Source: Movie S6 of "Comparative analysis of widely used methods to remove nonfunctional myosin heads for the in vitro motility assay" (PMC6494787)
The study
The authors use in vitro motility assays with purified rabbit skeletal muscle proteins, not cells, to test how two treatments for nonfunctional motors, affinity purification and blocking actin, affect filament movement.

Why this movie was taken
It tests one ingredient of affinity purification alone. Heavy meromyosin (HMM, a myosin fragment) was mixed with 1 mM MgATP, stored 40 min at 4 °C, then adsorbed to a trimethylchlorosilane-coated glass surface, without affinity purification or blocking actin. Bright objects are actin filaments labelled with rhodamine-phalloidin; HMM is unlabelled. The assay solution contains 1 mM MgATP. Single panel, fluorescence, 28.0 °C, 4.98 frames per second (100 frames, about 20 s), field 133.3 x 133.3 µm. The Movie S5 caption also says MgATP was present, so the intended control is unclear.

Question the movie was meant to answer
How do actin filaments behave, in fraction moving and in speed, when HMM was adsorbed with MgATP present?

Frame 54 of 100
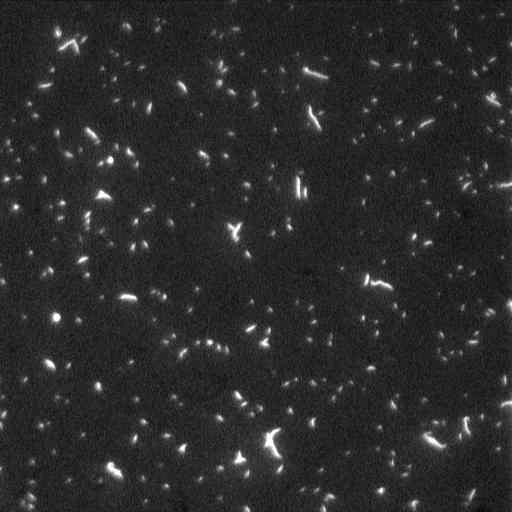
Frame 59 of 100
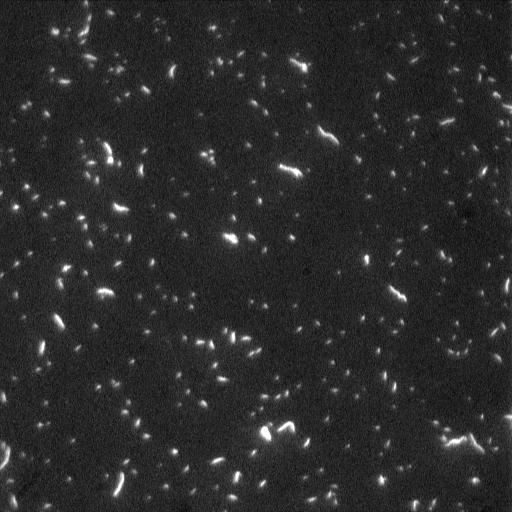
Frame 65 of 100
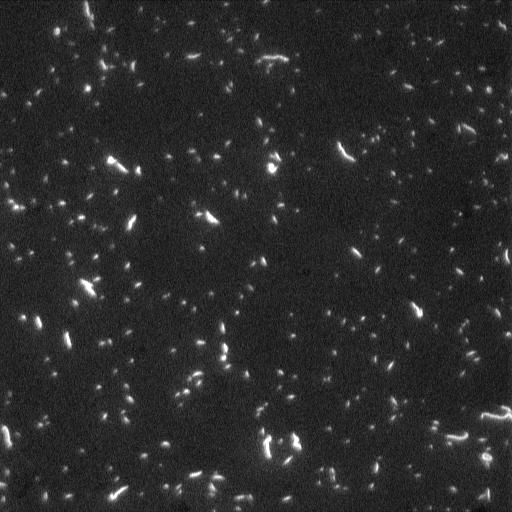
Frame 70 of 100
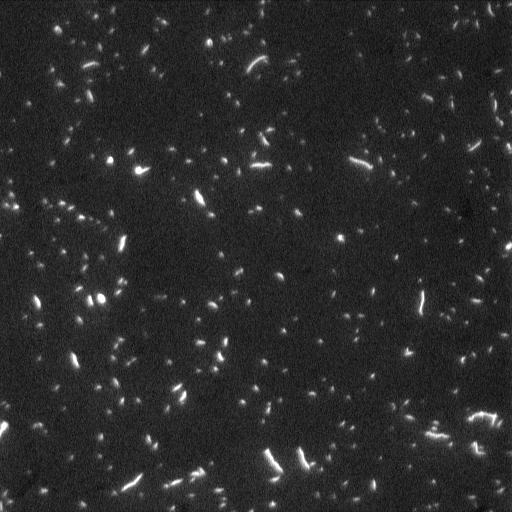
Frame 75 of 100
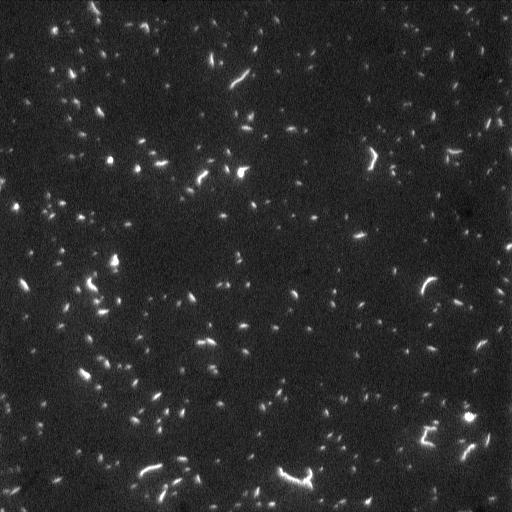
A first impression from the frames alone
A gliding short filament appears to arrive at an existing fixed spot and stay for the remaining 8 s. Frames show a faint round spot at this site in many frames from 1 to 54. A short filament lies a few µm away at frame 54 and seems to reach the site by frame 57. From frame 59 to 100 a brighter, elongated object lies there, with nearly constant position and orientation, while other filaments pass and overlap it. The notes report spots fixed throughout and arrests that release within about 3 s, but no witnessed onset of a lasting arrest. Established knowledge: an ATP-insensitive head can hold a filament that active heads cannot free, and a short filament has few active heads to pull it off. Inference: the site retains actin, whether through rigor-like heads, sticky glass, or the resident actin. A lasting arrest that begins during the movie is better evidence for a surface trap than spots that were already stuck at the start.

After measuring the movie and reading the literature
Gliding actin filaments get caught mid-movie
In these films, moving actin filaments can be seen to stop and stay stopped for many seconds, about 26 times in this field, and almost never in three fields where non-working motors had been removed or masked.

Untested first: the cause. No motor is visible, each condition is one field, and the link to dead heads rests on comparing movies.

What is seen is clear. A short actin filament glides onto a fixed spot at x=200, y=342. The signal is flat near 2,100, climbs over frames 57-59, and holds near 6,700 in clear frames to the end. Incoming filament plus spot sum to about 6,730, against 7,090-7,731 for the merged object. The newcomer lies 1.0 µm from the old spot and stays within about 0.1 px. A bright neighbour leaves as it arrives; the frames and intensities do not fit a swap, but a causal link is not excluded.

The event is one of many. A step detector found 28 arrests of about 5 s or more in this field, about 26 of them accepted by eye. So the first reader's view that lasting arrests are otherwise unseen is wrong. Fifteen of the 26 ended before frame 95.

The other movies suggest why. Fields without purification or blocking gave 35 (S1) and 19 (S5) candidates; affinity-purified, blocking-actin and doubly treated fields gave 1, 1 and 2, of which 1-3 are real by eye. The detector found 83-96% of synthetic arrests in all six movies, so the gap is not a matter of sensitivity. Per mobile object the rate is 0.53-2.61 per minute against 0.03-0.10. Two different ways of dealing with ATP-insensitive heads go with few arrests; MgATP during HMM incubation without pelleting does not. That favours dead heads over sticky glass. Against certainty: untreated fields differ fivefold among themselves, and preparations may differ.

The resident actin is probably not the trap. Occupied sites took 3 of 28 arrests here (p=0.09) but 5 of 82 over the three untreated fields, as chance predicts (p=0.47). Other filaments cross this spot and keep going. The detector is weaker there, so a small effect could hide. A preference for short filaments was absent here and in S5, though S1 captives were dimmer.

The paper calls dead heads obstacles and plots higher motile fractions after treatment (Figs 2-4). It does not report arrests as they begin, and for this condition the motile fraction is 'not shown'. Pauses caused by strongly binding mutant myosin are known (PMC5524339). What is left is a count of capture onsets: a new case of a known kind.

Side note: rough speeds of 8.2 µm/s in S5 and 5.35 in S6 suggest that S5 is the no-MgATP control of Fig 5a and its caption is mistaken.

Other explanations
1. Resident actin or a hot spot is the trap, about 0.10. FOR: newcomer overlaps a spot present from frame 1; S6 alone 3 of 28 arrests at occupied sites against 3.9% expected (one-sided p=0.09). AGAINST: pooled S6+S5+S1, 5 of 82 against about 4.5 expected (p=0.47); a filament crosses this site in frames 5-10 without stopping and others cross later. The detector recovered 57 of 84 at occupied sites against 80% on random ones, so weak enrichment is not excluded.
2. Sticky glass, about 0.10. AGAINST: same TMCS/BSA protocol gives almost no arrests in S2. Coverslip-to-coverslip differences are untested.
3. Braking by HMM adsorbed head-down with its tail exposed, the paper's explanation for slower speed, about 0.05. AGAINST: it should be raised by MgATP, yet S6 has no more arrests than S1 or S5.
4. Collision with or release by the neighbour, about 0.05. FOR: it leaves within 1-2 frames of the arrival. AGAINST: the newcomer stays afterwards; most S6 arrests show no touching neighbour (by eye).
5. Refocus or reorientation only. Excluded by checks.

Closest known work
PMC6494787 (source, opened, all text): same movies and same dead-head explanation, as static motile fractions. Left as new: arrests counted as they begin.
PMC5524339 (opened by passages), nearest outside paper: 0.01% strongly binding G680V myosin among skeletal HMM makes filaments pause and move. Same: gliding filaments halted by strongly bound motors. Differs: an added mutant, not dead heads of native HMM, and no purification or blocking comparison in the passages read.
PMC11445438 (opened by passages): 1-10% rigor-like heads can block sliding; no single captures in the passages read.
PMC7948409 (term search only): no match.
PMC12056559 (not opened, abstract opening only): simulation of pinned filaments.

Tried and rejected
Swap, refocus, repeated frames: rejected.
Resident spot as trap: not supported pooled.
Preference for short filaments: not seen in S6 (captured median 1,897 against 2,376, p=0.11) or S5 (p=0.46); S1 captured objects are dimmer (p=3e-6), which goes the reader's way, but left-behind fragments were not separated.
Detector: synthetic arrests recovered 45/80/88% at about 1,000/1,700/3,000 units; 12 of 2000 random sites fired (possibly real arrests); 0 when frames were shuffled. Two S6 candidates, (231,95) and (189,322), rejected for bad timing. S1: 18 of 35 viewed, mostly clear arrivals; S5: all 19 viewed, a few ambiguous, such as (207,239).
The reader's premise that no other lasting arrest begins in the movie is wrong.

